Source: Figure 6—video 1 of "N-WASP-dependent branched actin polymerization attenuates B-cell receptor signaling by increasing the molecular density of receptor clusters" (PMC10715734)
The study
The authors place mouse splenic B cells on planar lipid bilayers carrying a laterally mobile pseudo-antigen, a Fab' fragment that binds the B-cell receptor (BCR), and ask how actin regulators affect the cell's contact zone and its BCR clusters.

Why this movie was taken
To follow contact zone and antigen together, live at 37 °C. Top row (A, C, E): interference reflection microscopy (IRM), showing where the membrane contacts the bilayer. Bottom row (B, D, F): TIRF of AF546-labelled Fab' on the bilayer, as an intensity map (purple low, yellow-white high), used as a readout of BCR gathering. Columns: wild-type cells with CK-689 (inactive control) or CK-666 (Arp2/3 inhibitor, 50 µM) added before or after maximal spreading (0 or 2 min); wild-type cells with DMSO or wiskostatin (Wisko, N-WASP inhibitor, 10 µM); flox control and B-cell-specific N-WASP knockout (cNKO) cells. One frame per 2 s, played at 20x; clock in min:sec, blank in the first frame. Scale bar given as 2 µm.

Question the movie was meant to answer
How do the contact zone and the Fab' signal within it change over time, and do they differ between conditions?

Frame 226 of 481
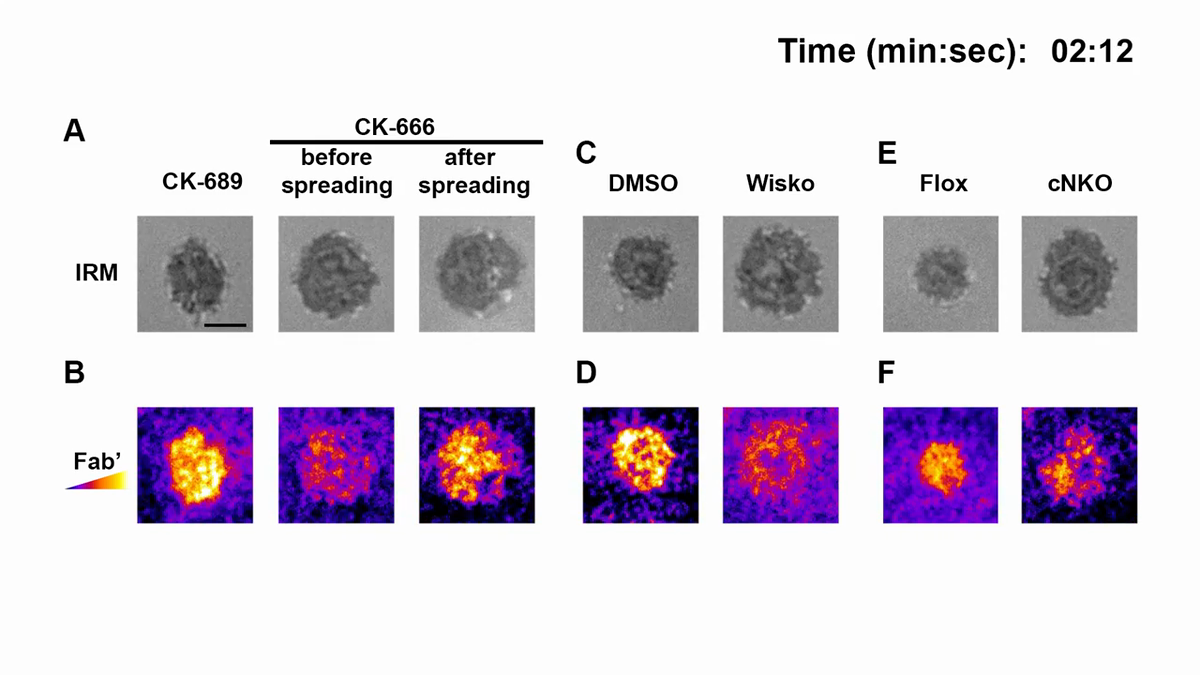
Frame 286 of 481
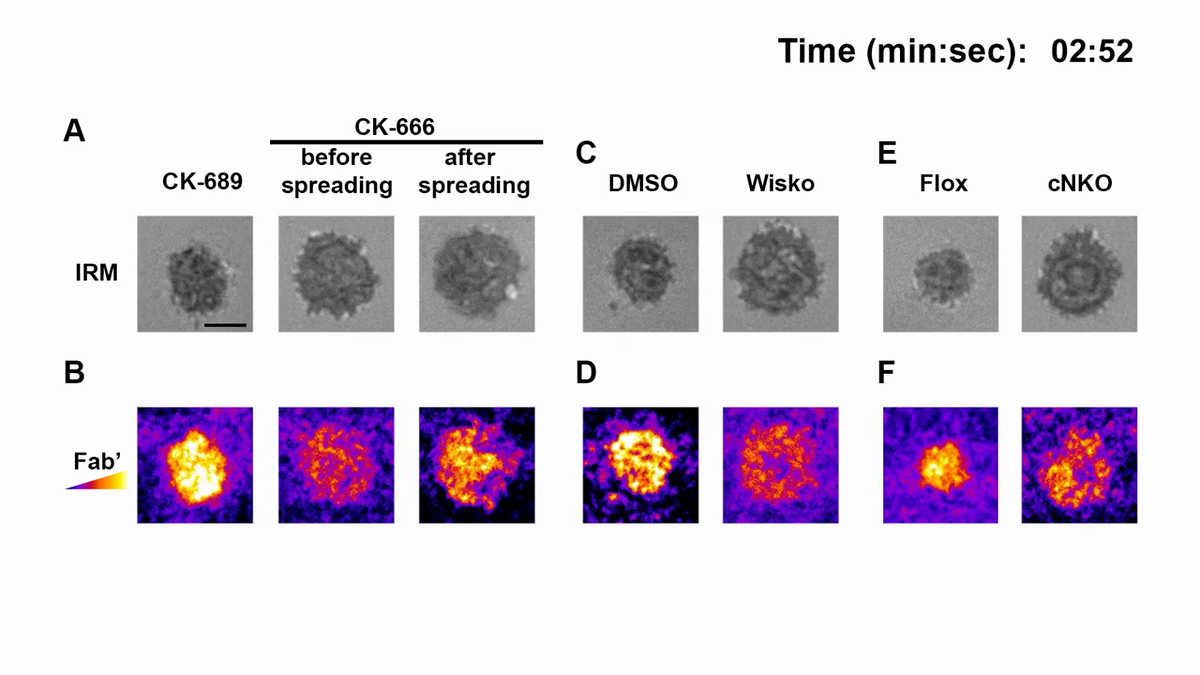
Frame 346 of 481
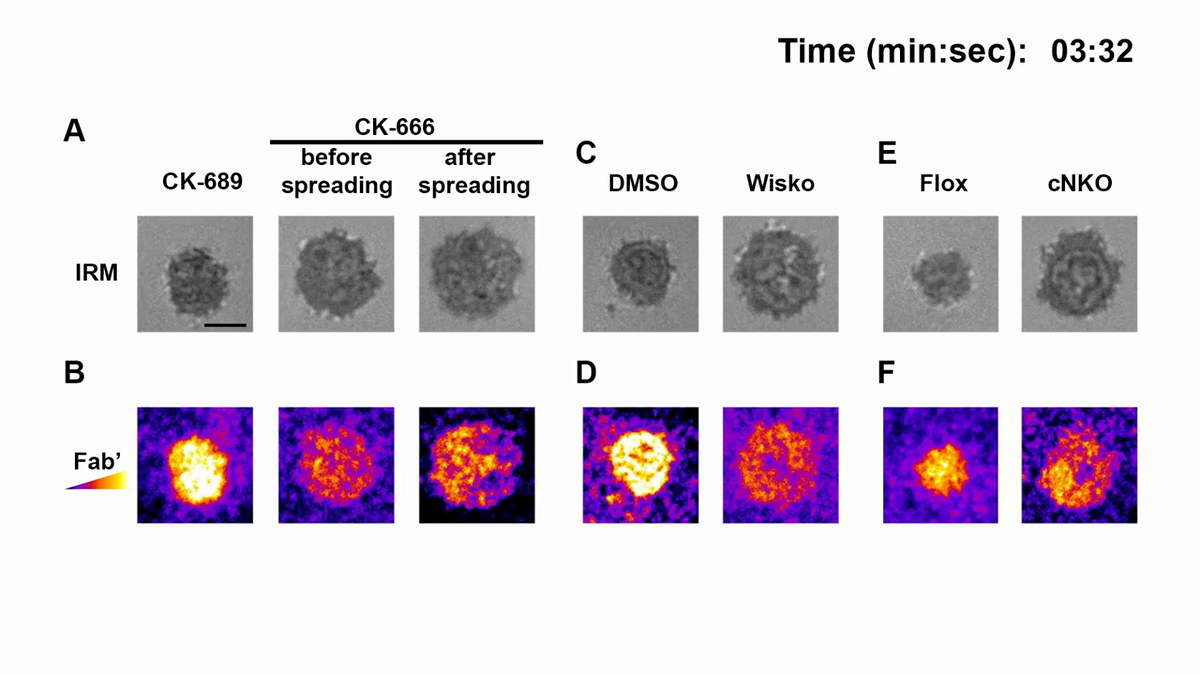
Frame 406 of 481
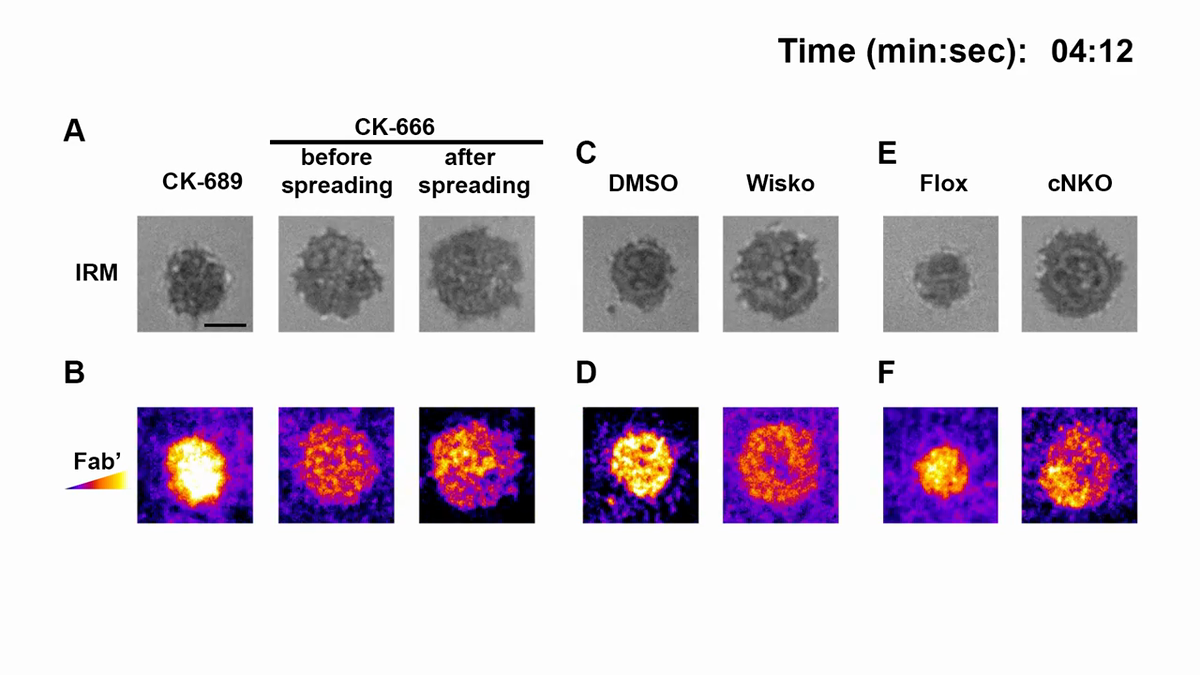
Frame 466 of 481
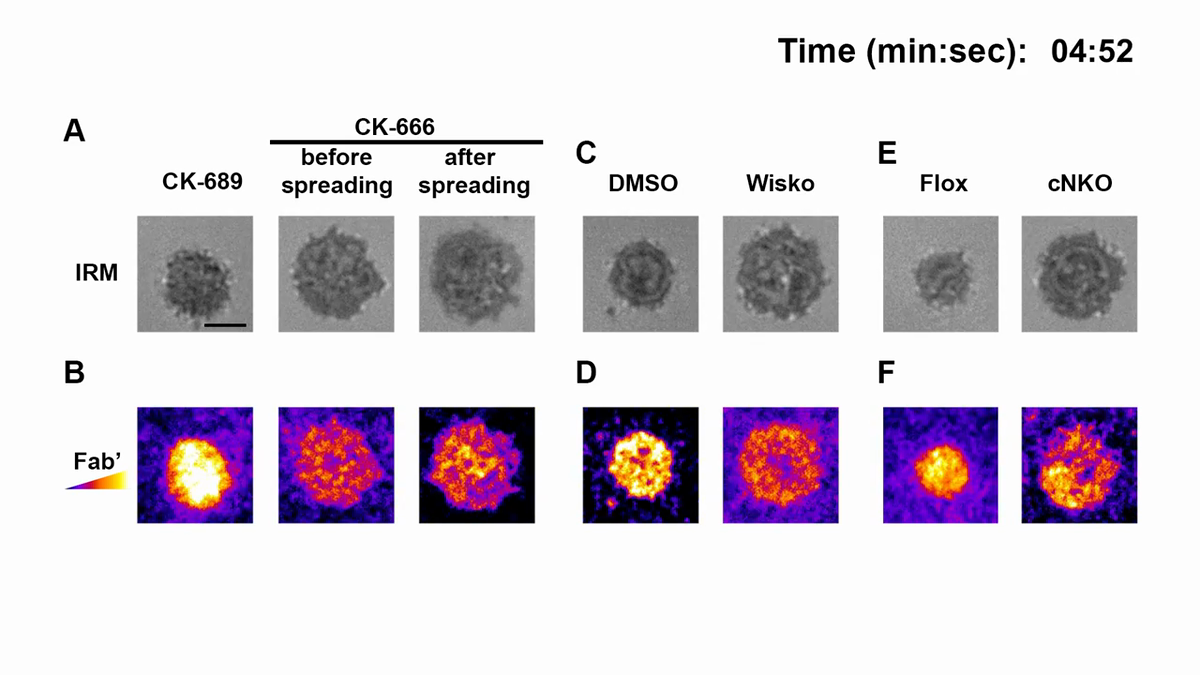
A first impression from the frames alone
A satellite body settles beside the cell and captures its own antigen. Frames: a faint ring-like or bright IRM feature appears near frames 219 to 226, turns dark by frame 246, and a Fab' punctum is present there by frame 259 and persists to the end. The bright-to-dark IRM sequence fits something descending onto the bilayer, and the Fab' spot suggests it carries BCR. Inference: it may be a shed vesicle, a blob at the end of an out-of-plane tether, or a filopodial tip. A residue left by the retracting edge is less likely because the place was not visibly covered by the contact. If detached, it would be a B-cell-derived particle that binds antigen independently of the cell.

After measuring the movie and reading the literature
Tiny body lands beside B cell, gathers antigen
In one event, beside one of seven filmed B cells, a body about half a micrometre wide hovered over the artificial membrane, landed about a micrometre outside the cell's visible contact, and within about twelve seconds had a spot of fluorescent antigen beneath it; what the body was and where it came from were not tested.

The tests that would identify this body (membrane and BCR labels, imaging above the plane, bilayers without Fab', counts away from cells) cannot be run on this file. What follows is one event beside one of seven cells.

B cells meeting antigen on a mobile bilayer gather it under their contact. In the DMSO control, a second, much smaller gathering appears outside the contact. Faint interference rings are present from about frames 192-207, then bright disc and dark-centred ring alternate, as expected for something small changing height above the glass. At frame 242 the spot turns dark, meaning close contact. Fab' stays within about 1.5 SD of background for the next few seconds, is clearly up at frame 251, about 6 s after landing, and is near plateau by frame 260, about 12 s. It persists to the end, dimmer than the cell. The contact never covered the site, so it is not a retraction residue. Two channels agreeing over about 75 time points, with a delay, make noise and display flicker unlikely.

What the body is remains open. Gathering of mobile Fab' suggests a surface that anti-mouse immunoglobulin binds; BCR is the simplest inference and is untested. A free particle is slightly favoured: it slid about 6 px sideways while the contact centroid hardly moved in x, and there is no continuous in-plane bridge. Against that, it stays about 1 µm from the cell, the gap narrows to 9.9 px at one point, both later drift downward, and their motion correlates at 0.46 in y over longer lags. A tether above the plane or stage drift would explain this. A third source is preparation debris: T cells were removed with anti-CD90.2 and complement, and the authors mention debris.

It does not repeat: 0 of 3 other movies, though none carries Fab'. The Fig 1 movie appears to show the same cell. The dark body beside the WKO cell was there before that cell and barely moved, so debris unrelated to the filmed cell does occur. One of seven panels here has such a body.

The paper does not report it in what I examined; Fig 6 supplements were read only as captions. T-cell ectosomes that bind ligand on bilayers are established, and B-lymphoma microvesicles carry IgM. The landing and capture sequence is real; 'satellite' of this cell is unproven, and the best case extends a known kind.

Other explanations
(a) Out-of-plane microvillus, bleb or filopodial tip still joined to the cell, about 0.35. For: close to the flank, shared downward drift, size near the reported microvillus width of 0.2-0.5 µm, rim full of small bright/dark spots, and a weaker peripheral Fab' spot upper left near (43,21) that may move the same way. Against: sideways motion apart from the cell, no in-plane bridge; but TIRF and IRM cannot see a tether above the plane.
(b) Shed B-cell vesicle or bleb with BCR, from this or another cell, about 0.3. For: Fab' gathering. Against: no membrane or BCR label, no release seen, no second case.
(c) Preparation debris carrying Ig, about 0.3. For: T cells were lysed with anti-CD90.2 and complement, so antibody-coated fragments that the Fab' might bind are possible (inference; antibody species not stated in the passage read); the authors mention debris; a static dark body precedes the WKO cell. Against: no evidence that debris here gathers Fab'.
(d) Optical or display artefact, below 0.03. Against: two sequentially acquired channels, about 75 time points, delayed Fab'.
(e) Residue of the retracting edge, about 0.02. Against: site never covered and rings precede contact.

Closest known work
Nearest: PMC6748831 (opened): T-cell synaptic ectosomes bud onto planar bilayers, are left as trails, and bind peptide-MHC through exported TCR. Same: receptor-bearing membrane particle with ligand on a supported bilayer. Differs: T cells, release under the synapse, identity shown by labels. Left as new here: only the timed landing and Fab' gathering of one unidentified body beside a B cell.
PMC5561059 (opened): WEHI-231 B-lymphoma microvesicles carry IgM; about 120 nm, CD24 study, no bilayer or antigen capture in passages read.
PMC7177964 (opened): review; BCR stimulation induces pMHC-II exosome secretion; no antigen recapture in passages read.
PMC10806406 (opened): review; microvilli 0.2-0.5 µm wide, abundant on T and B lymphocytes; ectosomes and microvilli particles.
PMC6128830 (abstract only): T-cell microvilli shed as TCR-rich particles onto antigen-bearing APCs.
PMC8236648 (abstract only): germinal-centre B cells form actin-rich pod-like structures with BCR microclusters.

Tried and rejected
Fixed ROI at the body's final place made the change look gradual because the body moves; replaced by tracking. Cell drift by phase correlation was about 3 px against 6-7 px by contact centroid, so how closely the body follows the cell is uncertain. Ring-centroid tracking while hovering was too noisy to show direction or origin. LifeAct at the WKO body: +4.1 ± 3.0 grey levels over a local reference, within the cell's glow (cell 95th percentile 171): no clear F-actin, and since that body predates the cell it says nothing about the DMSO body. IRM correlation between the Fig 1 and Fig 6 DMSO panels did not peak at the matching frame, so their identity rests on viewing. First attempt at that script failed on an array-size error. Plain channel-sum Fab' maps are not monotonic in the contact, so Fab' numbers use the inverted lookup table, itself imperfect (mean residual 15 colour levels).

